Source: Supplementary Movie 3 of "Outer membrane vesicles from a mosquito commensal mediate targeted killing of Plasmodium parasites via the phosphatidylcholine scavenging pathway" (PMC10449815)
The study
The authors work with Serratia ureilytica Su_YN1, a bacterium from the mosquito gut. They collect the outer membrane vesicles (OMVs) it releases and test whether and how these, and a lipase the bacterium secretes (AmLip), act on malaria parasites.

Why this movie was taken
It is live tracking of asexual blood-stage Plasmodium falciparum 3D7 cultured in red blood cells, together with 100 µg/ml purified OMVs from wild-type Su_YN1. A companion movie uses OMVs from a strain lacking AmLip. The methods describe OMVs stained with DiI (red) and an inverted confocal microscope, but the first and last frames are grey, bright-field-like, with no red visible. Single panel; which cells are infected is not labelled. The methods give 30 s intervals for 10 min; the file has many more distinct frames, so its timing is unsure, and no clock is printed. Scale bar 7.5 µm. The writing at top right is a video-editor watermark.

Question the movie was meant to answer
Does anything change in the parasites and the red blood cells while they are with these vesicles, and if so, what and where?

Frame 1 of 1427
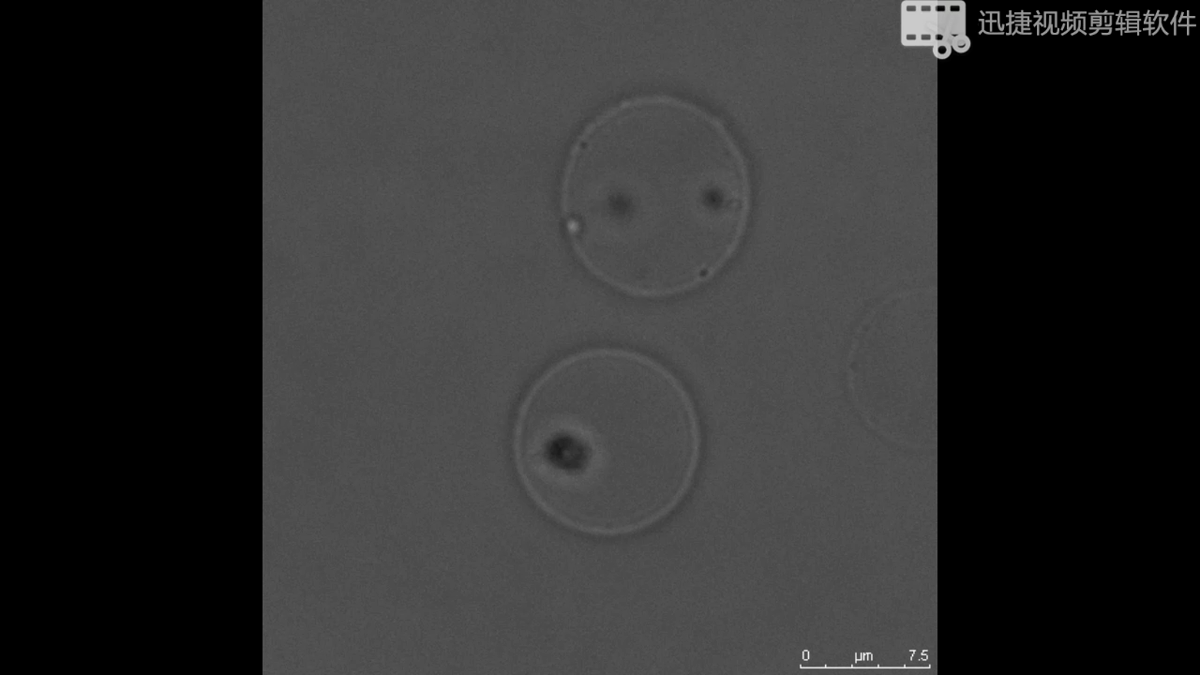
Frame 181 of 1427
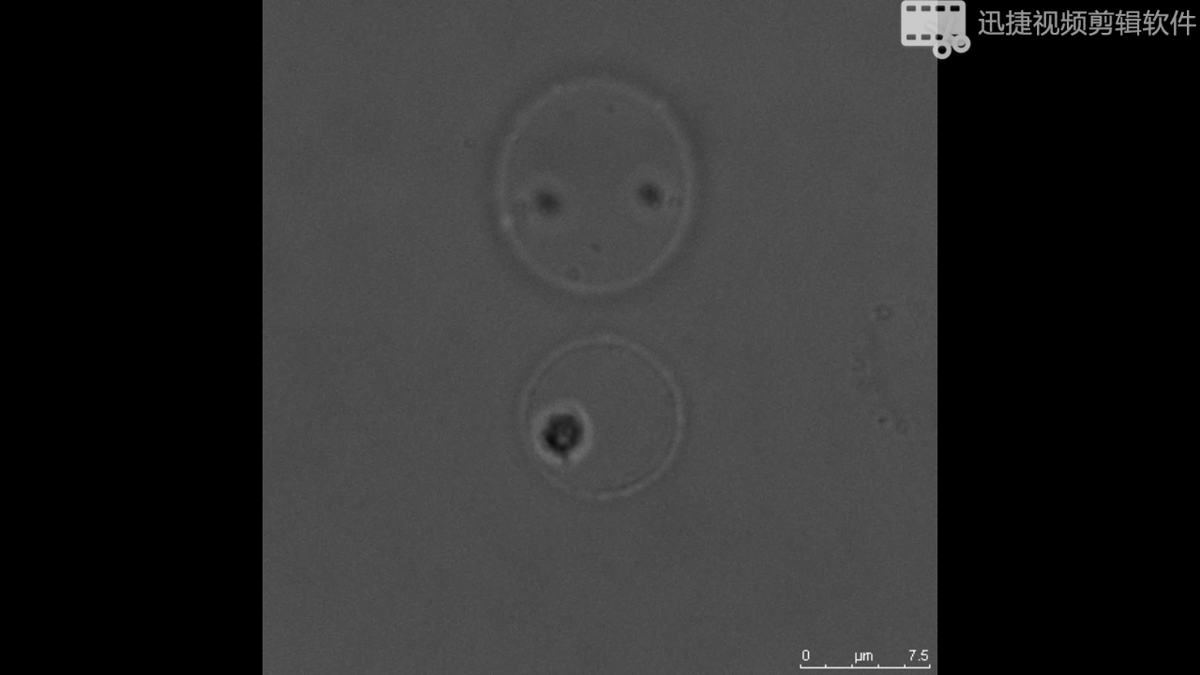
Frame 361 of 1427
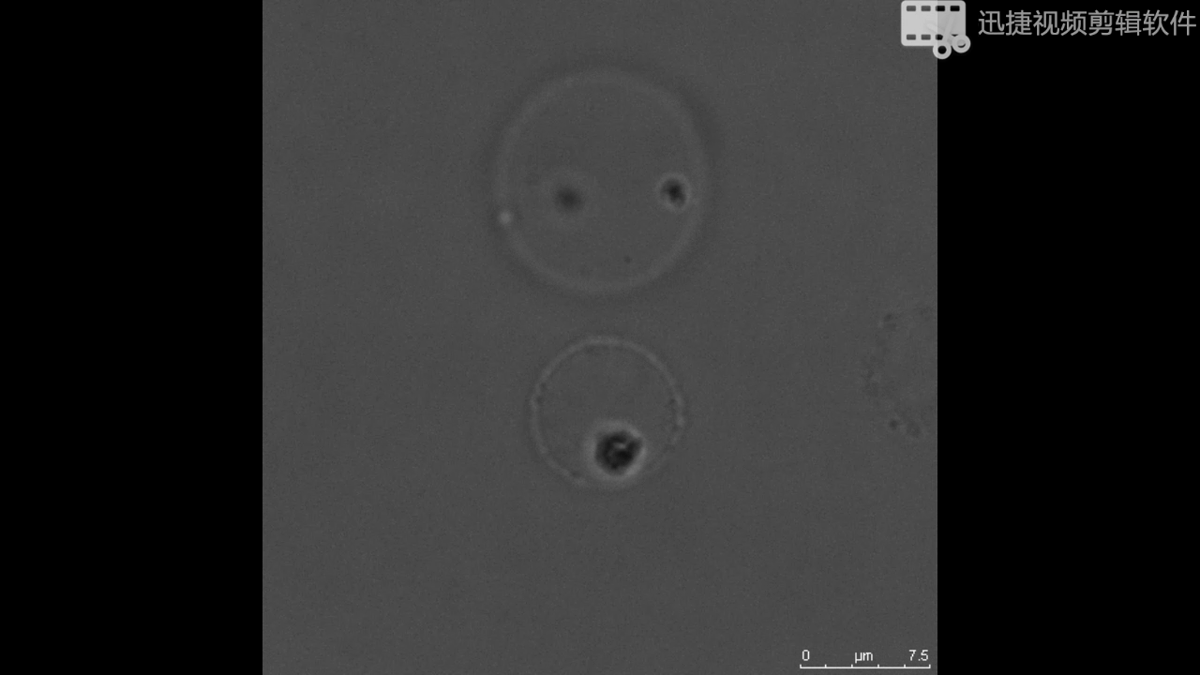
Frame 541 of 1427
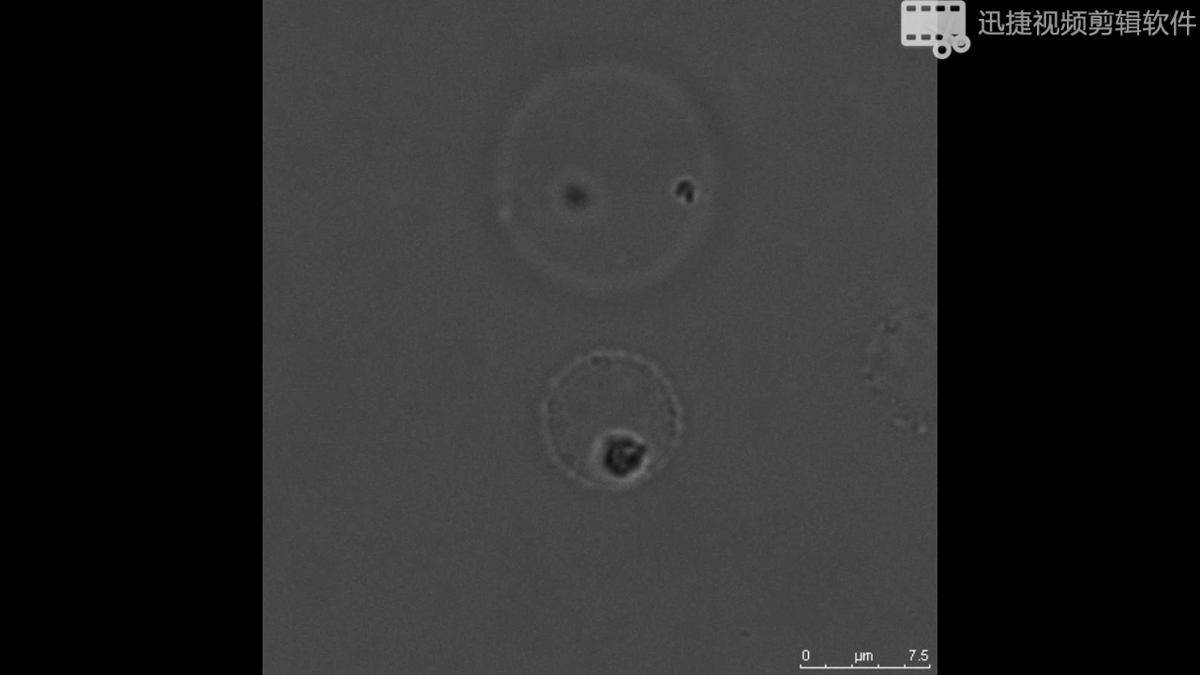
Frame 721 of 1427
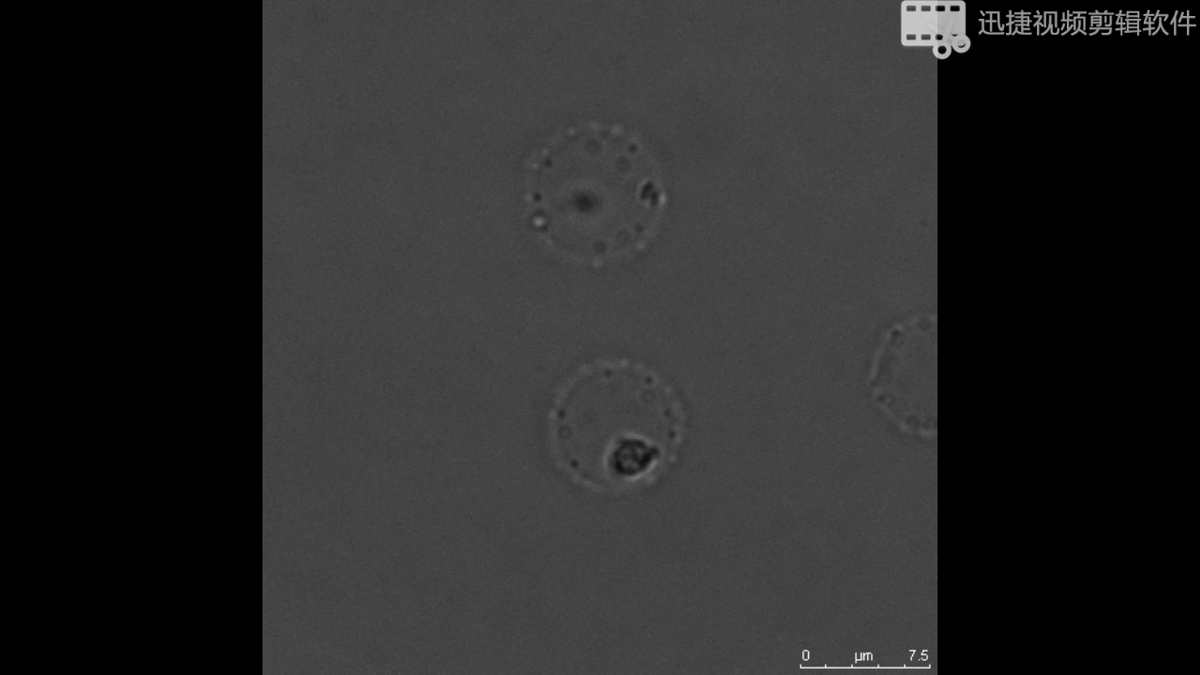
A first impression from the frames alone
The two dark bodies keep a nearly fixed fraction of the cell's width through both spreading and collapse. Seen: the bodies are about 5.4 µm apart when the cell is about 10.7-11 µm wide, about 6.3 µm at nearly 13 µm, 3.8 µm at 8.2 µm, and 3.5 µm at about 7.2 µm. The ratio stays near 0.46-0.50 although width changes almost twofold. The granule near the rim also keeps roughly 0.7-0.8 of the radius. Inference: bodies loose in cytoplasm need not do this. They may be anchored to a membrane or skeleton that stretches and contracts nearly uniformly, centre as well as rim. If so, membrane is not simply lost at the edge. The notes treated the bodies as free to move, and the proportional scaling argues against that. It also makes the spreading harder to dismiss as rim blur.

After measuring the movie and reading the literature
Spots draw inward together as red cell collapses
In one red cell treated with bacterial vesicles, eleven small spots drew inwards together in an orderly way when the cell suddenly collapsed; its two dark bodies stayed only roughly in proportion to the cell's width, and did not follow its edge from moment to moment while it was widening.

Tests that this claim needs and that could not be run come first: a membrane dye, labelled spectrin and z-stacks do not exist for this movie, and only one cell has two bodies. The lipase-lacking control cell does not shrink, so it cannot test scaling. Two tests that could be run, frame-by-frame following during widening and timing at onset, came out against fixed proportionality.

The upper red cell widens slowly and then collapses suddenly. I tracked both dark bodies and a fitted rim in every kept frame. The first reader's sizes are right: about 11.2, 13.1 and 7.2 µm wide, with separations of 5.4, 6.2 and 3.4 µm. The ratio, however, drifts from 0.51 to 0.47 during widening, dips to 0.43 at onset and returns to 0.45-0.48. During widening, separation first outpaces the radius and then lags it, and the detrended correlation is zero: two slow trends give the apparent match. At onset, separation falls 6% before the radius falls 1%, though the cell jumps and the right body changes appearance in the same frames.

In the collapse, 11 of 11 tracked granules draw inwards by one common map, to 0.66 of their starting spacing, with errors of 1.1-2.4 px; pair separations scale with the radius with median exponent 1.04. That map, fitted without the bodies, predicts their separation to 1.7 px, but runs 6% low by frame 850, and the bodies' own exponent, 0.89, is below the granule range. Measured as gaps to the rim, 7 of 11 granules are closer to a constant gap and 4 of 11 to scaling; among the 6 inside 0.9 R it is 4 of 6 for scaling. Nothing but the left body samples the centre.

So orderly inward movement is seen; a uniformly shrinking membrane is inferred; anchoring of the bodies and a role for the skeleton are untested. A right body near the closing rim, with a left body near the centre, fits the two bodies as well (1.44 px). Surface particles with rapid shrinkage occur in pure lipid liposomes given melittin (PMC3705284), so a skeleton is not needed.

The paper already reports that the host membrane 'appeared blistered and shrunk' and shows DiI-labelled beads. What remains is one measured cell. A 13 µm sphere would exceed a normal red cell's membrane area several-fold (established knowledge), so the scale, the shape or added lipid is unexplained.

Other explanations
1. Geometry only: closing rim carries or pushes the right body, left body near the centre and uninformative. For: fits the bodies as well. Against: does not explain the interior granules. About 45% for the bodies.
2. Spectrin skeleton contracting. For: orderly map. Against: lipid-only liposomes also form surface particles and shrink rapidly (PMC3705284). Untested: no skeleton label in the movie. About 10%.
3. Focus or apparent rim change. For: rim blurs during widening, body contrast changes at 559. Against: granule and body separations also shrink without using the rim. About 10% for the collapse, 35% for part of the widening.
4. Whole-cell rotation altering the projected separation in the first phase. For: the bodies move together across the cell (x correlation 0.98). Against: y correlation -0.37; 3D chord models hardly help (CV 1.4 or 1.3% against 2.1%). About 50% as a contributor.
5. Zoom or splice. Against: scale bar and body sizes fixed, lower cell shrinks on its own schedule. Under 2%.

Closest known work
PMC10449815 (source, opened in part): same blistering and shrinkage; no scaling measured.
PMC3705284 (opened, passages), nearest outside paper: melittin on giant liposomes gives area increase, or 'phased shrinkage' with small bright particles on the surface and rapid shrinking. Same: surface particles and abrupt shrinkage. Differs: pure lipid, peptide; no mapping of particle positions in the passages read.
PMC10097772 (opened, passages): electroporated red cells swell, then haemolyse with sudden motion and contraction. Differs: about 1.5 s, haemoglobin jet; its model finds the spectrin contribution to the motion negligible and implicates actomyosin.
PMC4233320 (opened, passages): red-cell ghosts vesiculate in 5-8 min with patchy spectrin loss. Differs: curling, inside-out vesicles.
PMC5824807 (opened, passages): P. berghei gametocyte egress, host swelling then membrane vesiculation. Differs: natural egress.
Left as new: only the measured, roughly proportional inward movement of 11 granules in one cell.

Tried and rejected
Activity-threshold rim: included the dark halo and failed in blurred frames. Late rim fit after ~1030: locked on an inner edge. 3D chord test: too insensitive. Contraction centred on the left body: the fixed point is near (328,155), the body near (312,141). Lower-cell body as second case: fraction wanders while its direction turns; coarse tracking. Shuffled identities: weak control, beaten by any orderly inward motion. Area loss to 30% of peak: assumes a sphere and a blurred peak rim, so not used as a claim.

